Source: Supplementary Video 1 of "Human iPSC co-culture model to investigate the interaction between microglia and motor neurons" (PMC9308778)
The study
The authors make spinal motor neurons and microglia from human induced pluripotent stem cells (iPSCs), grow them together in one dish, and test the identity and function of both cell types, as a model for motor neuron diseases such as ALS.

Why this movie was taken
It is part of the functional description of unstimulated co-cultured microglia. The microglia come from a healthy-donor line that constitutively expresses RFP (shown orange); the motor neurons come from a healthy control line, carry no label and are seen only in brightfield (grey-brown). Single view, RFP over brightfield, spinning disc confocal, 20x, 37 °C and 5% CO2. The image is stitched from 2 x 2 tiles, so straight seams are not biological. One image about every 30 s; the supplement gives 10 min for the movie, while the main text describes 1 h of imaging. The 22 frames fit about 10 min. No clock or scale bar is seen in the frames checked.

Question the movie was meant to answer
What do the microglia and their processes do over minutes, in shape and position, and how do they relate to the neurons and neurites around them?

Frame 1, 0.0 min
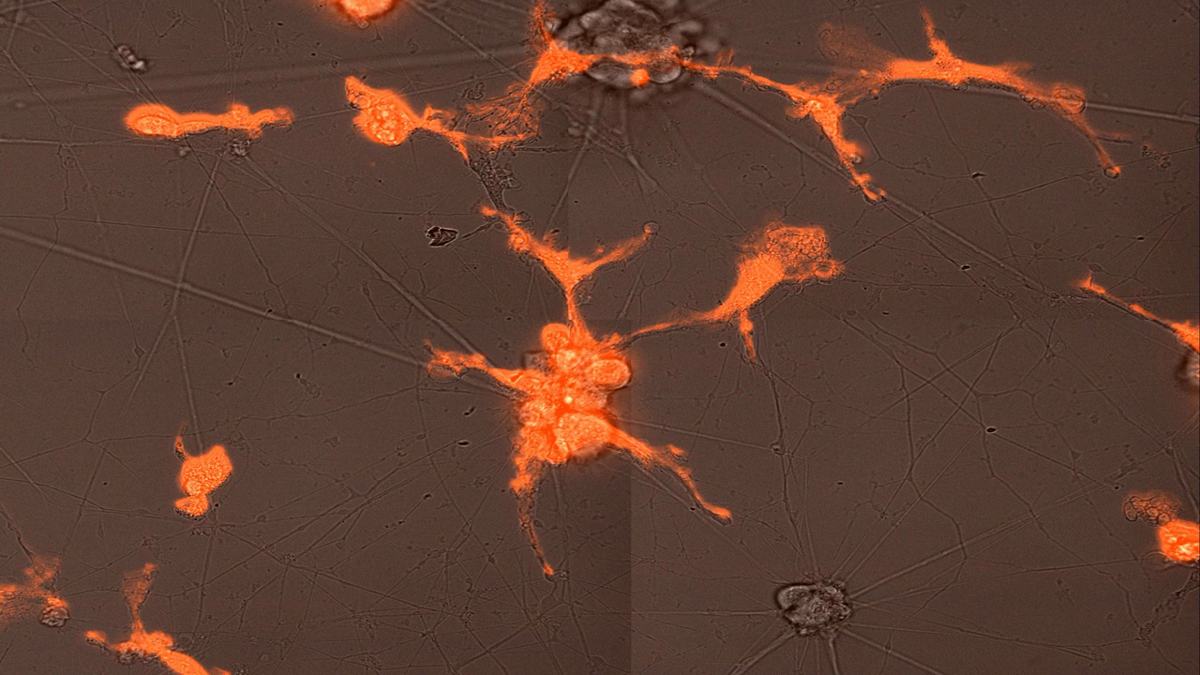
This dish pairs two human iPSC-derived cell types that meet in the spinal cord: motor neurons, which build the network, and microglia, the resident immune cells that patrol it. The unlabelled motor neurons have gathered their somata into a few clumps joined by straight neurite bundles, probably under tension, with finer neurites branching across the substrate between them. The microglia carry constitutive RFP, which reports cell identity and outline, not activation.

In living brain, microglia keep their somata fairly still while actin-driven processes extend and retract, contacting neurons and clearing debris. In rodent tissue this baseline surveillance needs the potassium channel THIK-1, whereas P2Y12 steers processes towards damage (PMC5783715). The movie asks whether unstimulated co-cultured microglia patrol in this way over minutes.

At the start the microglia are mixed in form. Some are compact; others send out a few branched arms, less elaborate than mature microglia in tissue. Several arms end in knobs or thin, ruffled sheets, as expected of actin-rich exploring membrane. Rounded vesicles fill some bodies, possibly phagosomes or macropinosomes, though their contents are unknown; the round upper-left body is instead packed with bright refractile granules. Many microglia crowd into a central cluster where neurite bundles converge, so they probably cover neuronal somata, and another stretches along the upper neuronal clump. A granular, RFP-negative strip lies between two microglial arms; it could be debris or an unlabelled cell. One frame cannot show which processes are moving.

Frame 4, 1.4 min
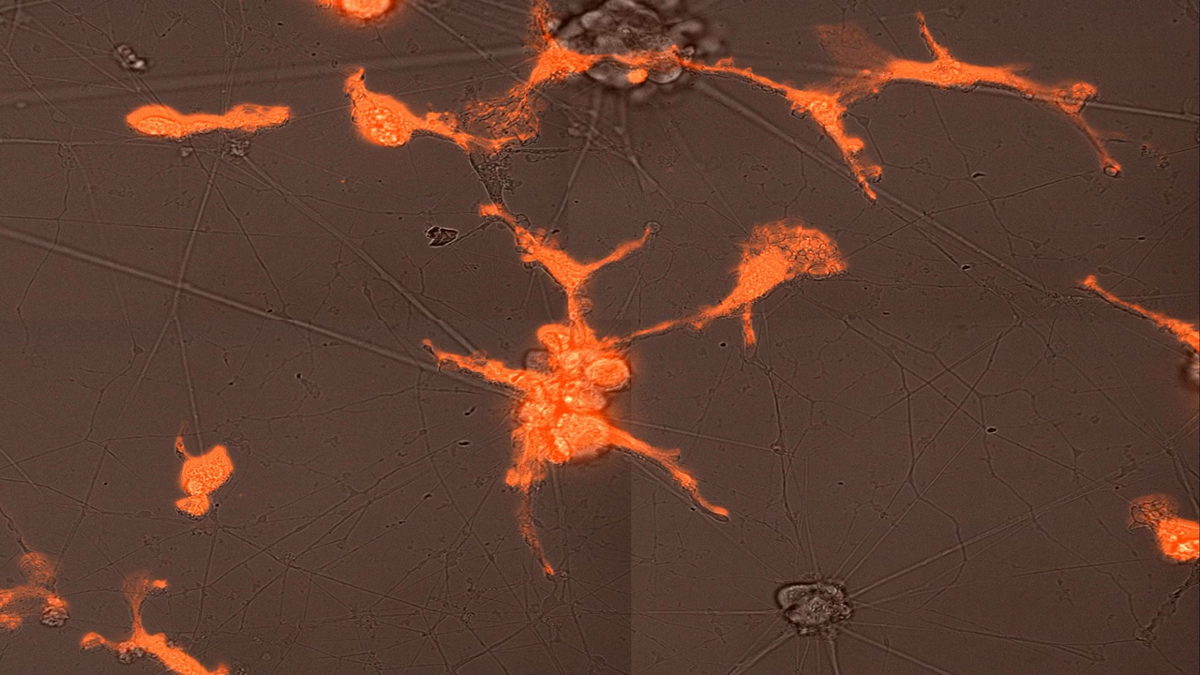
The microglia are remodelling their edges while their bodies stay in place, which is the surveillance-like behaviour the movie was looking for. Near the lower left, one microglial arm already ended in a thin, RFP-poor fan; by 1.4 min the bright fold at its tip has moved round to one flank as a thick side lip. A ruffle is therefore shifting along a standing sheet, rather than the arm itself forking. The arm reaching left from the central cluster draws in a dim veil and leaves a narrow point. Such changes fit local actin assembly and contraction rather than whole-cell migration.

The vesicle-filled microglia beside the cluster reshapes its broad end stepwise, its knobbed margin becoming a smoother fan. The honeycomb of vacuoles persists as a zone, although its cargo remains unknown. In its short side process the RFP pulls back from the tip, yet a faint membrane outline still reaches the neurite junction, so cytoplasm withdraws while the tip seems to stay attached. The neurite bundles and neuronal clumps barely move, so the microglia are probing a stable network without visibly disrupting it.

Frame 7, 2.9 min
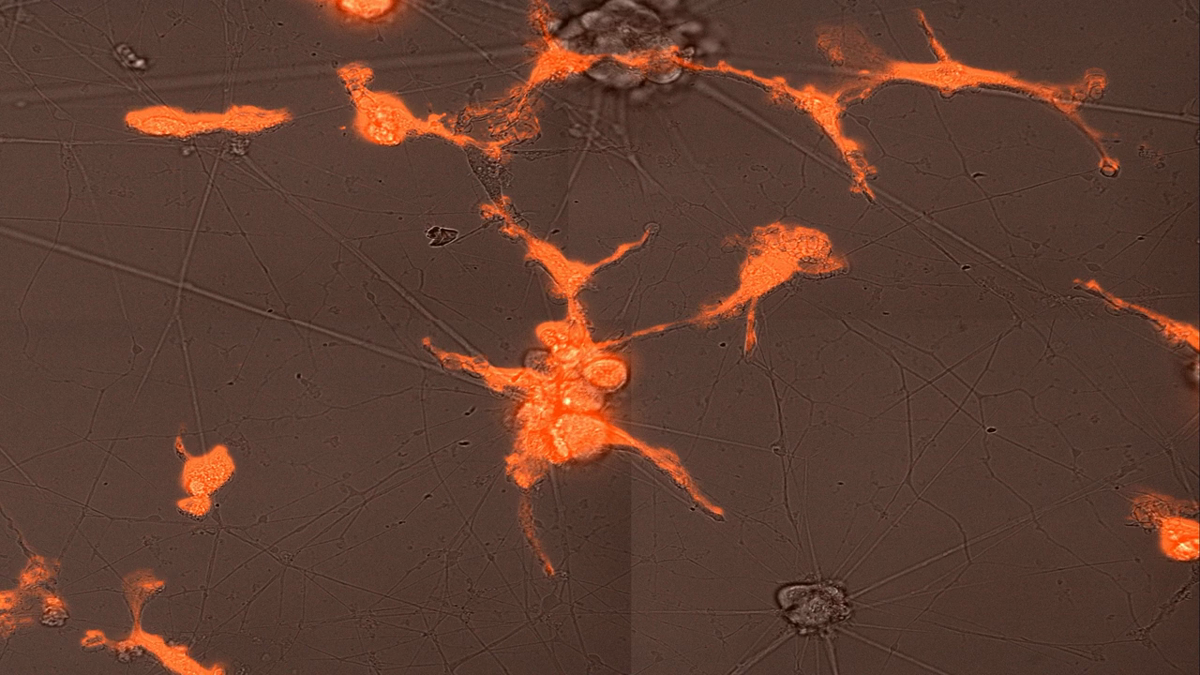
The microglia keep cycling their tips between thin sheets and knobs while most somata hold position. The lower-left arm stretches its side lip outward until about 2.4 min and has drawn part of it back by 2.9 min, while the thin fan behind it stays spread; the fold lives for a minute or two on a longer-lived sheet. The upper-left microglia broadens its narrow tip early into a lobed knob. These switches fit Rac/Arp2/3-driven ruffling alternating with contraction, though neither is measured here.

The vesicle-filled microglia pushes out a small projection on one flank and a pointed lip on the other. RFP refills part of its thinning side process towards the tip held at the neurite junction, so the earlier retreat of cytoplasm was reversible.

In the upper neuronal clump, a round RFP-positive knob fades within about a minute and is gone by 2.9 min; it probably withdrew or left the focal plane. Beside the granular RFP-negative strip, a fine spike seems to lengthen, favouring living membrane, perhaps microglial but too thin for detectable RFP, over inert debris.

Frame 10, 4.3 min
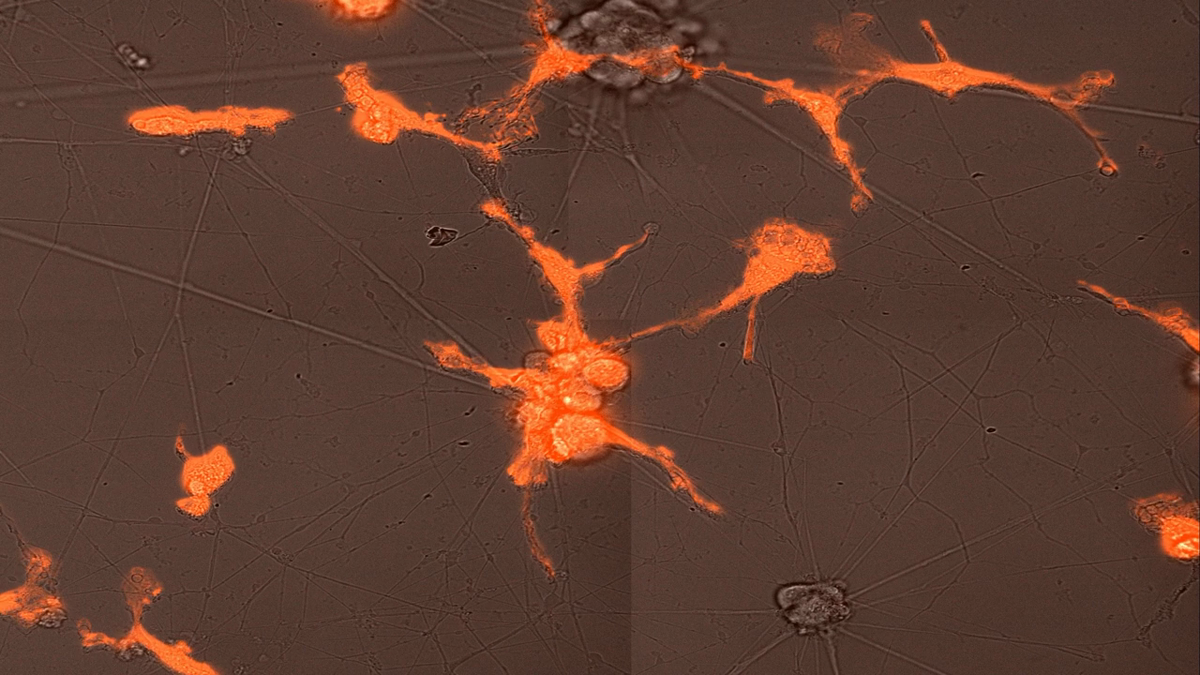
The microglia continue probing, and several probes now reverse. The vesicle-filled microglia draws in its pointed lip within about half a minute, and a large RFP-poor pocket at the lip's base closes by 3.8 min as cytoplasm fills the broad end, while thin ruffles rise and fall along its far margin. Its body stays put and many vacuoles remain, so membrane is being redistributed without net migration. Its side process refills to a more even, blunt-ended rod that reaches the neurite junction; whether the contact stabilises it cannot be judged from one process.

The arm reaching left from the central cluster, earlier narrowed to a point, spreads into a blunt lobe again. The lower-left fan gains a sharp-rimmed, round profile near its outer edge, forming at about 3.8 min and clear by 4.3 min. A ruffle closing into a macropinosome would produce this, but a curled, still open ruffle is possible in a single plane. The upper-left microglia thickens the neck behind its knob, probably as cytoplasm flows into it.

The neurite network stays in place. Beside the RFP-negative strip, thin loops without RFP open by 3.8 min and give way to fine spikes by 4.3 min. This membrane is active, but its owner remains open.

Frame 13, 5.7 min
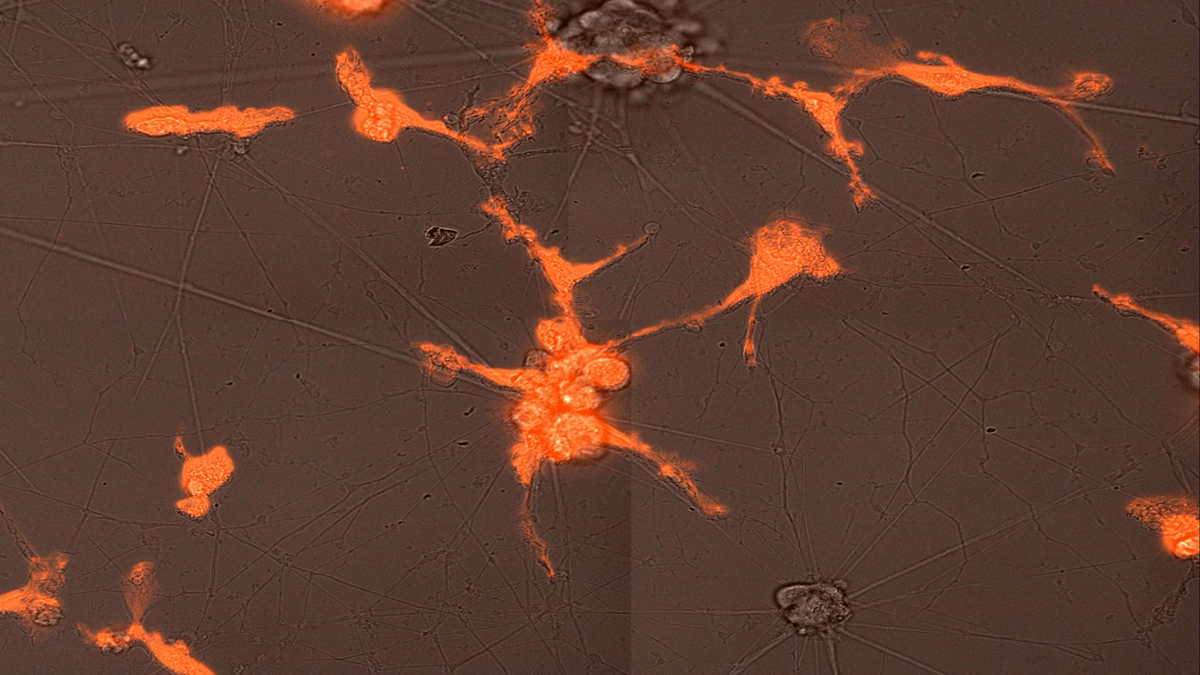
The microglia now show how a probe is given up. The upper-right microglia keeps shortening its upright process, slowly until about 4.8 min and then fast, and by 5.7 min what is left lies folded against the body, which stays put. Loss of adhesion or of stiffening actin, together with actomyosin contraction, would explain this.

Elsewhere, probing continues. The upper-left microglia lengthens its lobed arm, and the vesicle-filled one pushes its pointed lip out again. Its side process keeps its grip on the neurite, but the even rod becomes a thin shaft with a knobbed tip. In the lower-left fan the sharp-rimmed round profile is still there, now with a bright rim. It has outlived the ruffles around it, which suits a macropinosome, though it has not visibly moved towards the cell body.

The RFP-negative strip is active: its spikes lengthen clearly and thin, curled sheets spread beside it, making inert debris unlikely. Faint RFP also enters its upper end from the bordering microglial arm. The cluster's left arm spreads a dim veil with roughly 40% of the arm's RFP signal. Thin microglial membrane can therefore be faint, and at least the strip's upper end is probably microglial, although an unlabelled cell remains possible for the rest.

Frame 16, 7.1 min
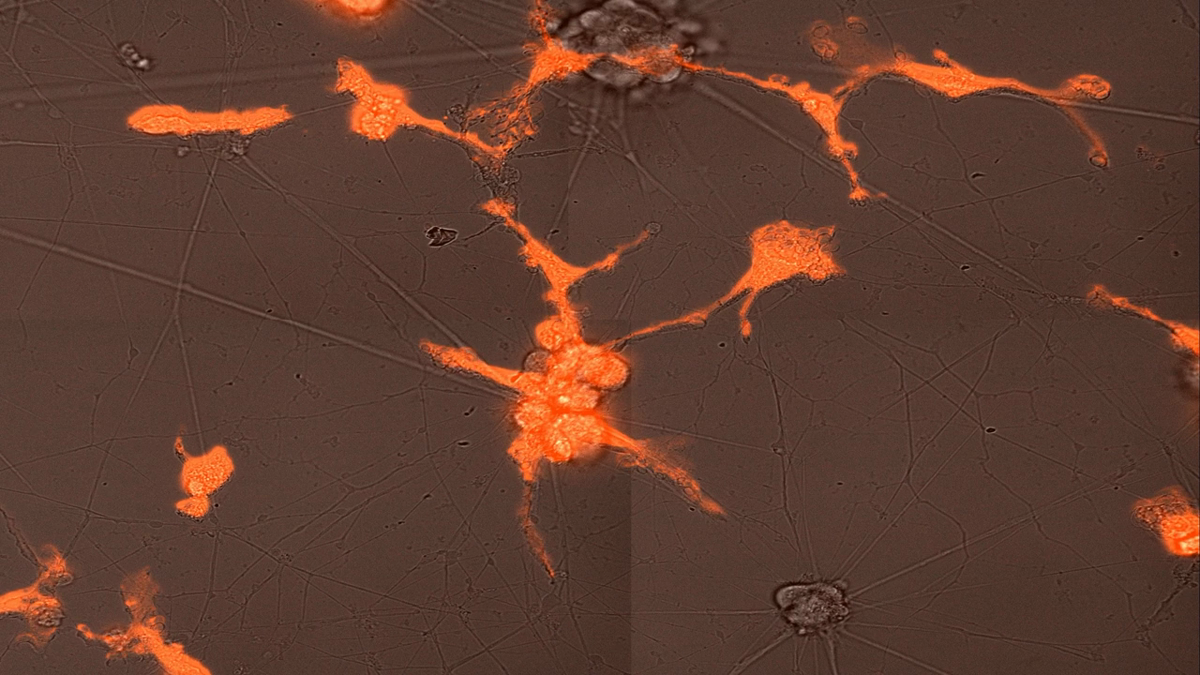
The microglia are now mostly drawing probes back. The vesicle-filled one starts to retract its side process after about 6.2 min and by 7.1 min has cut it to roughly two thirds of its length, with a kinked shaft and a bulbous end. The neurite junction its tip had reached stays in place, so neurite contact held this process for some minutes but did not fix it. Loss of tip adhesion followed by actomyosin contraction would fit.

The cluster's left arm draws in its dim veil and narrows to a solid point by 7.1 min. The round profile in the lower-left fan is gone by 6.7 min without a visible journey to the cell body, so it may have collapsed, fused or left focus. Faint RFP spreads farther into the upper end of the granular strip while its middle stays free, and the curled sheets beside it collapse into rounded folds. This strengthens, without proving, a microglial origin for that end.

Protrusion continues elsewhere. The cluster's lower-right arm spreads a faint lateral ruffle, and the lower-left microglia broadens its stalk. The upper-right microglia keeps its folded process as a short knobbed stub. Somata and neurite bundles stay put.

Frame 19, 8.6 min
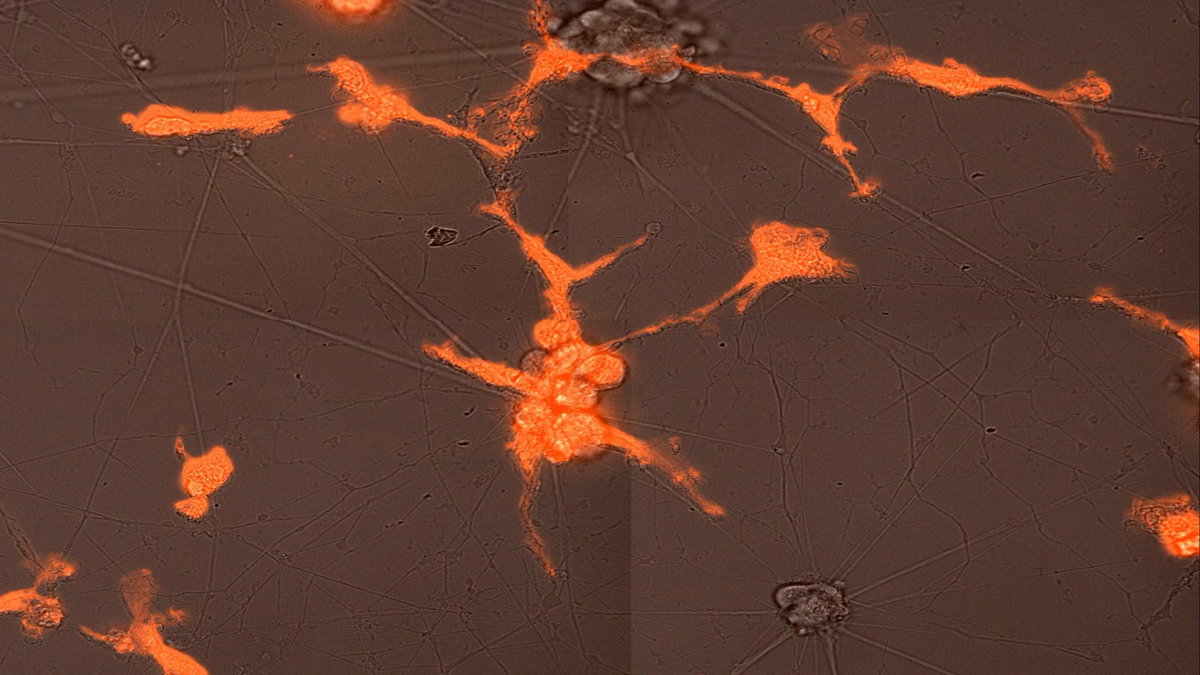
The rounded upper-left body swells and probably ruptures, the largest change so far. Its RFP-positive outline grows by about 16% between 7.1 and 8.1 min, its bright refractile granules lose contrast by 8.1 min, and by 8.6 min a smooth, RFP-filled balloon stands out from one flank. A faint RFP haze spreads around it in all directions from 8.1 min, strongest close by at 8.6 min, while the distant background hardly changes. Soluble RFP escaping through a permeable membrane best explains this, although the body lifting out of focus could add glow. In macrophages, swelling accompanies loss of membrane integrity in pyroptosis (PMC5682879); the kind of death here is unknown. RFP-positive specks shift nearby, but similar ones drifted past earlier, so they are weak evidence of shedding.

The elongated part with the lobed arm keeps its RFP and reaches farther outward. The rounded body is therefore probably a second cell that this microglia was touching or covering.

Elsewhere, faint RFP recedes from the granular strip's upper end. The lower-right arm's ruffle condenses into short knobs, and the vesicle-filled microglia pushes out its lip as thin, RFP-poor loops while its side stub shrinks further. The neurite network remains in place.

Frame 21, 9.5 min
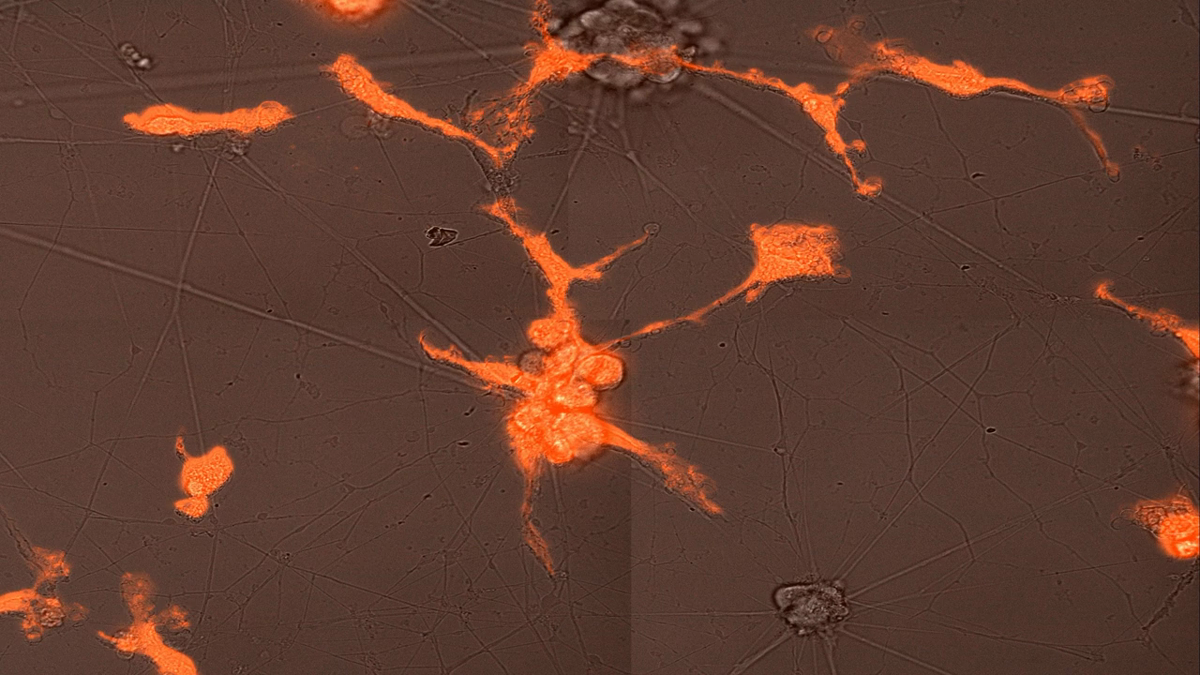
The ruptured upper-left body empties. Its balloon loses more than half of its RFP between 8.6 and 9.0 min, dimming evenly rather than behind a moving edge, and by 9.5 min an almost RFP-free round outline and a granular clump remain where it was. The haze near it fades and evens out. A swollen membrane that has leaked its soluble protein would look like this; in pyroptotic cells too, soluble proteins escape while organelles stay in the corpse (PMC10611922). RFP in this area falls by about a quarter from its 7.1 min level, with no such loss in the neighbours measured. The alternative, a microglia sliding off an unlabelled body, would not explain the haze or the even dimming. The elongated microglia beside it stays RFP-bright and streamlines into a slim cell, so it survives and simply draws clear of the remains.

Elsewhere, the vesicle-filled microglia squares off its broad end and keeps its vacuoles, with an RFP-poor loop left at its lip. The cluster's lower-right arm spreads its knobs back into a lacy ruffle, while its left arm thins to a curved tip. Faint RFP has left the upper end of the disputed strip, so its origin stays unresolved. Neurites hold position.

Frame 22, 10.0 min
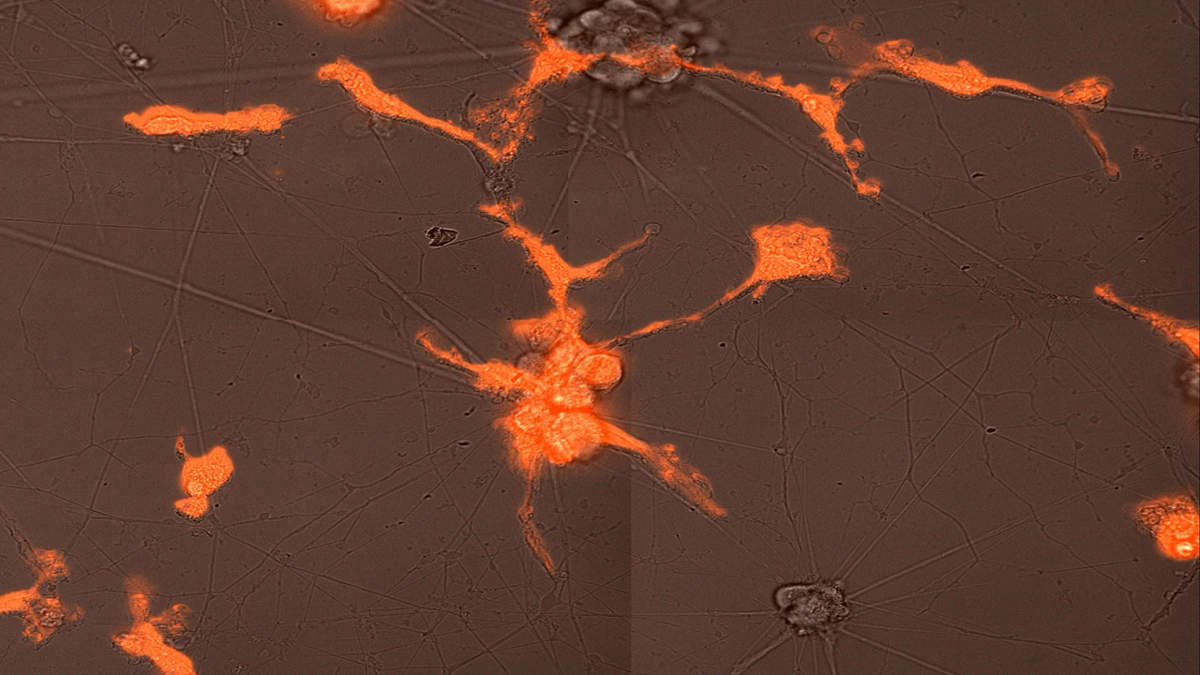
Inside the central cluster, one microglia abruptly changes shape: a rounded, RFP-positive body at its top throws a soft-edged, RFP-filled lobe sideways within half a minute, and its granular body shows through more clearly. A bleb or rapid actin-driven spreading could do this. The lobe also resembles the balloon on the upper-left body, so early swelling is possible, but this body has not lost its RFP overall and one frame cannot decide. The lobe's blur suggests it lies out of the focal plane, so contact with the nearby RFP-poor soma is unproven.

The surviving upper-left microglia pushes its lobed tip farther out, while the empty outline and granular clump stay put. The fine neurite at the clump was already visible at the body's edge at the start and may only pass beneath, so it does not make the clump a neuron.

The cluster's left arm reopens its curved tip into a small loop, and its upper arm splays beside the granular strip, which remains RFP-negative. The lower-left microglia pulls in a thin side arm and shortens its fan.

The neurite bundles still hold. Over ten minutes, these unstimulated microglia mostly recycle protrusions around stable neurons, with one probable cell rupture; no engulfment is resolved.

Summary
Microglia patrol neural tissue by extending and retracting actin-rich processes, and here they do so on a network of motor neuron clumps joined by neurite bundles. From 0 to 7.1 min most microglial bodies stayed put while their arms cycled between sheets, knobs and points. A lower-left fan carried a side fold that grew until about 2.4 min and then withdrew, and held a round, possibly macropinosome-like profile from about 3.8 to 6.2 min. The upper-right microglia shortened a process, folded it against its body by 5.7 min and did not regrow it. The vesicle-filled microglia kept its vacuoles but retracted its neurite-associated side process after about 6.2 min. The largest change came late: between 7.1 and 9.5 min a rounded upper-left body swelled, ballooned, shed an RFP haze and emptied, probably by lysis, while the elongated microglia beside it stayed RFP-bright. A body in the central cluster threw out a soft lobe at 10.0 min. Local actin assembly and contraction, alternating with adhesion loss, probably drive the probing, although none was measured. The neurites and neuronal clumps barely moved.

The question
The movie answers the question partly. It shows clearly that microglia reshape continually, with tips changing within 0.5 to 1.5 min, while most bodies hold position. The vesicle-filled body shifted only slowly towards its broad end, and the upper-left body is the main exception (7.1 to 10.0 min). Activity differs between cells: the compact lower-left microglia hardly changed.

The relation to neurons is less clear. Microglia overlie neurites and neuronal clumps without visibly displacing them, but overlap in one plane does not prove contact, and the side process that reached a neurite junction for some minutes still retracted. No engulfment is resolved, and ten minutes is too short to judge slow migration.

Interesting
1. The rounded upper-left body probably lysed (7.6 to 9.5 min): it swelled, lost refractility, released an RFP haze that spread outward, and left an empty outline with a granular clump. Moderate to high confidence in leakage; the kind of death, its cause (including light exposure) and whether this was a separate cell are unknown. Focus change may contribute. A death dye, z-stacks and an unexposed control would test this.

2. Two arms from the central cluster keep their tips fixed from 0 to 10 min, one at a small round RFP-negative body and one beside a neurite junction, while other tips remodel. This could be stable adhesion or sampling of neuronal material. The persistence is clear, its meaning is not. A membrane label, a neuronal marker and longer imaging would help.

3. Thin microglial membrane can carry little RFP: the left arm's veil at 5.7 min has roughly 40% of the arm's signal, and loops at the vesicle-filled cell's lip (7.6 to 10.0 min) have less. Cytoplasmic RFP may therefore underestimate microglial reach. Faint RFP enters the upper end of the granular strip, peaks at about 7 min and withdraws, so that end is probably microglial; the middle never gains RFP. A membrane-targeted reporter with Lifeact would test this.

